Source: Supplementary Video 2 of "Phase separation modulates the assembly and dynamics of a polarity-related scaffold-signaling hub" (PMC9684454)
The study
The authors ask how PodJ assembles at the cell pole, using purified proteins and living bacteria.

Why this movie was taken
It is a photobleaching (FRAP) test on purified protein; no cells are present. YFP-PodJ_N is the soluble cytoplasmic part of PodJ (residues 1-601) fused to YFP, made in E. coli. It is shown in green and forms the droplets in the field. The standard assay used about 5 µM protein in HEPES buffer (pH 7.5) with 200 mM NaCl, 10% glycerol and 1 mM DTT, on a glass-bottom dish at about 25 °C, under a confocal microscope. A 488-nm laser bleached selected regions of droplets about 5 µm across for about 5 s; images were then taken about every 1 s. Single panel; which droplet is bleached is not labelled in the two frames seen. The printed clock runs from 0 to 31.754 s over 27 frames. Scale bar 10 µm.

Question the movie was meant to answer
What happens to the fluorescence of a droplet after it is bleached, and over what time?

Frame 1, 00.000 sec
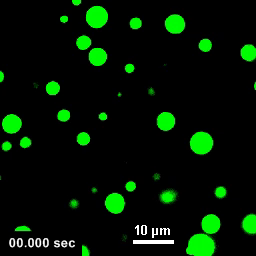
Purified YFP-PodJ_N, the cytoplasmic part of PodJ, has separated from buffer into dense, protein-rich droplets without cells, membrane or partner proteins. In *Caulobacter*, PodJ is known to gather signalling and pilus-assembly proteins at the swarmer pole. Its coiled-coil and disordered regions probably supply the many weak contacts that hold such a condensate together, so this segment appears able to self-assemble alone.

YFP reports where the protein is: strong in the droplets and almost undetectable between them, as expected if a dense phase coexists with a dilute one. Most in-focus droplets are round, roughly 2-6 µm across, which suggests that surface tension shapes them, although roundness alone does not prove they are still fluid. Near one edge of the field, a large droplet carries a small bulge and lies against a neighbour; this could be coalescence or simple contact. Dim, fuzzy bodies are probably small or out-of-focus droplets.

Bleaching will destroy YFP fluorescence but leave the protein in place, so any return of signal must come from unbleached molecules moving in, by mixing within a droplet or exchange with the dilute phase. No droplet shows a clear bleached region yet, so this looks like the pre-bleach state, although the near-saturated display could hide modest dimming.

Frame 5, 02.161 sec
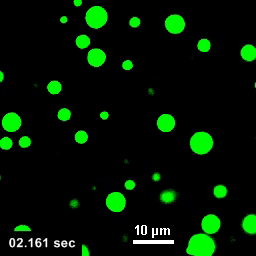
The droplets are still in what looks like the pre-bleach baseline: over these 2 seconds none shows a lasting loss of YFP signal, so the frames say nothing yet about how YFP-PodJ_N exchanges.

Several droplets jiggle in unrelated directions while others hold still, which points to Brownian motion rather than flow or stage drift. One free droplet about 2 µm across moved nearly 1 µm, about what thermal motion predicts in this dilute glycerol buffer. The stationary droplets, including several of the largest, have probably settled onto or stuck to the glass. Small droplets also change apparent size, and one tiny speck vanishes, most likely because they move through the thin confocal plane rather than grow or dissolve.

The bulge on the large droplet keeps its shape, and the neighbour stays separate. This weakens the coalescence idea on this timescale, though slow fusion or a pinned surface contact remains possible.

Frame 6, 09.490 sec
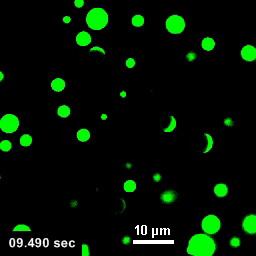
The laser has now destroyed YFP fluorescence in most of four droplets, each about 4.5-5.5 µm across, while neighbouring droplets stay bright. Each target droplet keeps a bright arc along one side, a thick crescent in three and a faint thin rim in the fourth. The largest has not moved, so its bleached region was probably off-centre. The upper droplet and the one beside the largest have shifted about 1 µm and 0.7 µm toward their crescent side since the last baseline view, so part of each probably drifted out of the beam. The arcs keep the curvature of round droplets, so the protein body is probably intact but dark.

These crescents are informative: had YFP-PodJ_N mixed across a droplet within the roughly 5 s bleach, the unbleached side would have been drained and the remaining signal evened out. Mixing over micrometres therefore seems slow on this timescale, although the high-contrast display sharpens the boundary and hides weak signal. Recovery cannot be judged yet, because this is one early post-bleach view.

Small droplets newly appearing between the larger ones have probably drifted into focus. The bulge on the large edge droplet stands out slightly less than before, and its neighbour remains separate.

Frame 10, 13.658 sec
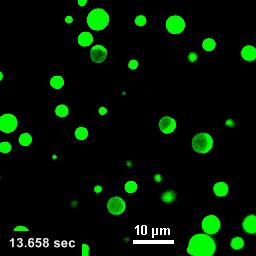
YFP signal is returning to all four bleached droplets, and it rises at every step over about 4 s. Each reappears as a whole round body, confirming that the bleach darkened YFP without dispersing PodJ_N. The largest returns in place but looks about 5.0 µm wide instead of 5.5 µm, as expected when a saturated outline loses signal rather than protein. Nearby small droplets come and go, probably by drifting through focus.

Where the signal returns matters. About 1 s after the first bleached view, the rim opposite each crescent is already brighter than the interior beside it, although an edge should look dimmer through blur. The interior also brightens broadly rather than behind a front spreading from the crescents, whose edges soften but persist. The most completely bleached droplet, with almost no crescent, refills fastest. Sideways mixing from the crescents therefore cannot be the whole source. Unbleached molecules probably cross the droplet surface from the dilute phase and also arrive from above and below the focal plane, while some YFP may be leaving a reversible dark state.

PodJ_N thus looks mobile and more fluid than the sharp crescents first implied, but recovery is still partial and the saturated display prevents measuring it.

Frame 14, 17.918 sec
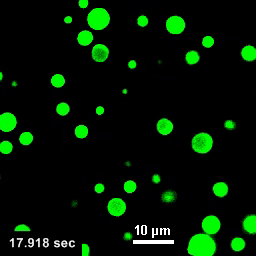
YFP-PodJ_N keeps refilling all four bleached droplets, which are now mostly bright about 8 s after the first clearly bleached view. The remaining dimness has shrunk to grainy inner patches, and the crescent boundaries have blurred, as expected if protein is mixing inside the droplets.

The margins stay ahead of the interior. The upper droplet and the largest bleached one are now bright along their bleached-side edges too, leaving a dim interior. This strengthens the case for unbleached molecules crossing the droplet surface from the dilute phase and then diffusing inward. The most completely bleached droplet, which had the smallest in-plane reserve, now has the brightest interior of the four, again arguing against the crescents as sole source. Supply from above or below the focal plane, or reversible YFP dark states, could still contribute.

Both exchange and internal mixing thus probably operate within seconds. Recovery remains incomplete, and display saturation may exaggerate it.

Meanwhile the large edge droplet's bulge is flattening into its outline, as slow coalescence of an attached small droplet would do; the bulge may instead be leaving focus.

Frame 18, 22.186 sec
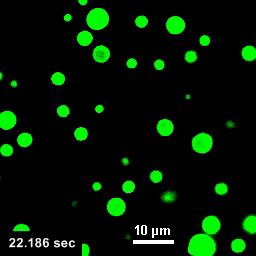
YFP-PodJ_N continues to replace bleached molecules in all four droplets, and the last dim protein is now deep inside them. About 13 s after the first clearly bleached view, two droplets are almost uniform. The largest keeps only a faint, grainy patch, and the upper one still has a clear dim core inside a bright outer zone.

This core-last pattern fits bright molecules entering at the surface and diffusing inward, since the interior is the longest journey. A reversible YFP dark state should recover in place, so it is less likely to be the main source. However, if the laser bleached the core hardest, even a uniform rise under this saturated display would leave a shrinking patch.

If diffusion dominates, crossing a roughly 2 µm radius in about 10 s suggests mobility near 0.1 µm²/s, only an order-of-magnitude guess but plausible for a viscous, liquid-like condensate. Droplet sizes hold steady, so molecules are being exchanged without visible net growth. The touching pair remains unfused.

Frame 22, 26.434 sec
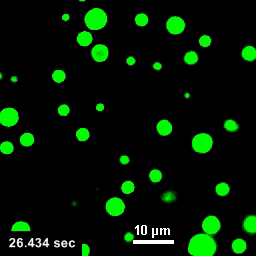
YFP-PodJ_N has nearly finished refilling the bleached droplets. About 17 s after the first clearly bleached view, two look uniform, the largest keeps only a trace of mottling, and the upper one still has a small, grainy dim core that has faded gradually. Most of the dense-phase protein therefore seems mobile, with no large locked fraction evident, although a saturated droplet can look full before its signal has completely returned.

The lag in the upper droplet qualifies my earlier diffusion estimate. At about 4.3 µm across, it is smaller than the roughly 5 µm largest droplet, yet it clears later. If distance to the core alone set the pace, the larger one should finish last. In-plane bleach depth does not explain the lag either: the droplet that was darkest at first is about the same size as the upper one, yet became uniform much earlier. The upper droplet probably had less unbleached protein above and below the focal plane, or a slower supply from the dilute phase, so 0.1 µm²/s remains only a rough guess.

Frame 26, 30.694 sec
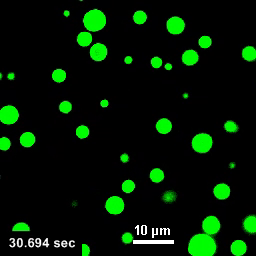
YFP-PodJ_N is completing its exchange in the last lagging droplet. The upper droplet's dim core fades step by step to a faint speckle, while the other three bleached droplets now look uniform, about 21 s after the first clearly bleached view. Because this last dark patch keeps fading, it is better explained by slow refilling than by a permanently locked core. A small immobile fraction could still be hidden by display saturation.

The condensate therefore probably holds PodJ_N through weak bonds that break and re-form within seconds, letting molecules move while the droplet persists. At the *Caulobacter* pole, such turnover could let partner proteins enter and leave a stable scaffold, although full-length PodJ is membrane-anchored (PMC8980812) and may move more slowly.

Small droplets that appear or enlarge are most likely drifting into focus. The large edge droplet and its neighbour still have not fused, but its bulge has settled into a shallow shoulder. Fluidity here therefore rests mainly on recovery and roundness, with the rounded bulge as possible support from slow coalescence.

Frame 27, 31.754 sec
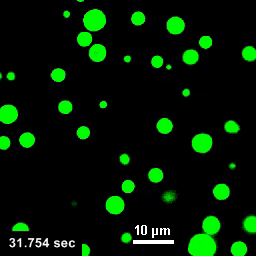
YFP-PodJ_N has almost finished refilling the upper droplet, where only a faint central mottling remains, barely weaker than a second ago. The other three bleached droplets stay uniform, so the movie ends about 22 s after the first clearly bleached view with recovery visually near complete. Most dense-phase PodJ_N is therefore probably mobile, as expected of a liquid-like condensate, but display saturation rules out a reliable half-time or immobile fraction.

The upper droplet also shifts about 0.3 µm, within the range of Brownian motion, so it is not firmly stuck to the glass. A free droplet could also rotate and carry unbleached protein into the focal plane, but turning alone would not fill a dim centre, which still favours molecular movement. Nearby small droplets change apparent size in opposite directions within this second, fitting drift through focus better than growth or dissolution. No droplets visibly fuse.

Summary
Purified YFP-PodJ_N forms dense droplets with no cells, membrane or partner proteins, so this cytoplasmic segment can probably self-assemble through many weak contacts. Most droplets are round, as expected if surface tension shapes them, and the free ones jiggle by Brownian motion.

At 0-2.2 s the system is at baseline. By 9.490 s the laser has darkened most of four droplets about 4.5-5.5 µm across, leaving crescents or a thin rim. From about 10.5 s signal returns across each, with the rims opposite the crescents ahead of the interiors, and by 17.918 s only dim interiors remain. Two look nearly uniform by about 22 s, the largest follows, and the upper one retains slight central mottling at 31.754 s.

Bright molecules most likely replaced or mixed with dark ones, although GFP-family proteins can also leave reversible dark states (PMC4169462). The bright rims point to entry from the dilute phase; the crescents and protein above or below the focal plane probably add to it. The bonds holding PodJ_N therefore probably break and re-form within seconds while each droplet persists.

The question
The fluorescence of a bleached droplet returns within seconds. Four droplets are dark at 9.490 s, partly refilled at 13.658 s, mostly bright at 17.918 s and visually almost full at 26.434-31.754 s, some 17-22 s after the first clearly bleached view. The most completely bleached droplet refills fastest. The upper one, of similar size, is slowest, and its core clears last.

The movie answers clearly that fluorescence recovers, and roughly how fast. It answers only partly how completely: the saturated display rules out a trustworthy half-time or immobile fraction. It also cannot apportion recovery among dilute-phase exchange, internal mixing, out-of-plane supply and reversible YFP darkening. Recovery supports a mobile, liquid-like condensate, but classical FRAP alone does not prove phase separation (PMC9758202).

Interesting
1. The bulge on the large droplet at the field edge, about 0.6 µm proud at 0 s, flattens gradually to a shallow shoulder by about 23 s while the droplet's visible area stays constant. A small droplet was probably absorbed slowly; leaving focus is less likely but possible. The study's companion movie shows YFP-PodJ_N droplets merging and rounding. Confidence is moderate. Timed fusions in optical tweezers would test this.

2. The largest bleached droplet narrows from about 5.5 to 5.0 µm by the first views after bleaching and never widens again, although it stays in place. Lasting fluorescence loss probably dims its edge, so recovery may be less complete than it looks. Two unbleached droplets also narrow, but gradually, so focus drift may add to it. Confidence is moderate for the narrowing and low for its cause. Unsaturated z-stacks with a second dye would test it.

3. Several free droplets appear or enlarge over 32 s. Dense droplets sinking into focus, or focus drift, seem likelier than growth. Confidence is moderate. Three-dimensional tracking would distinguish these.

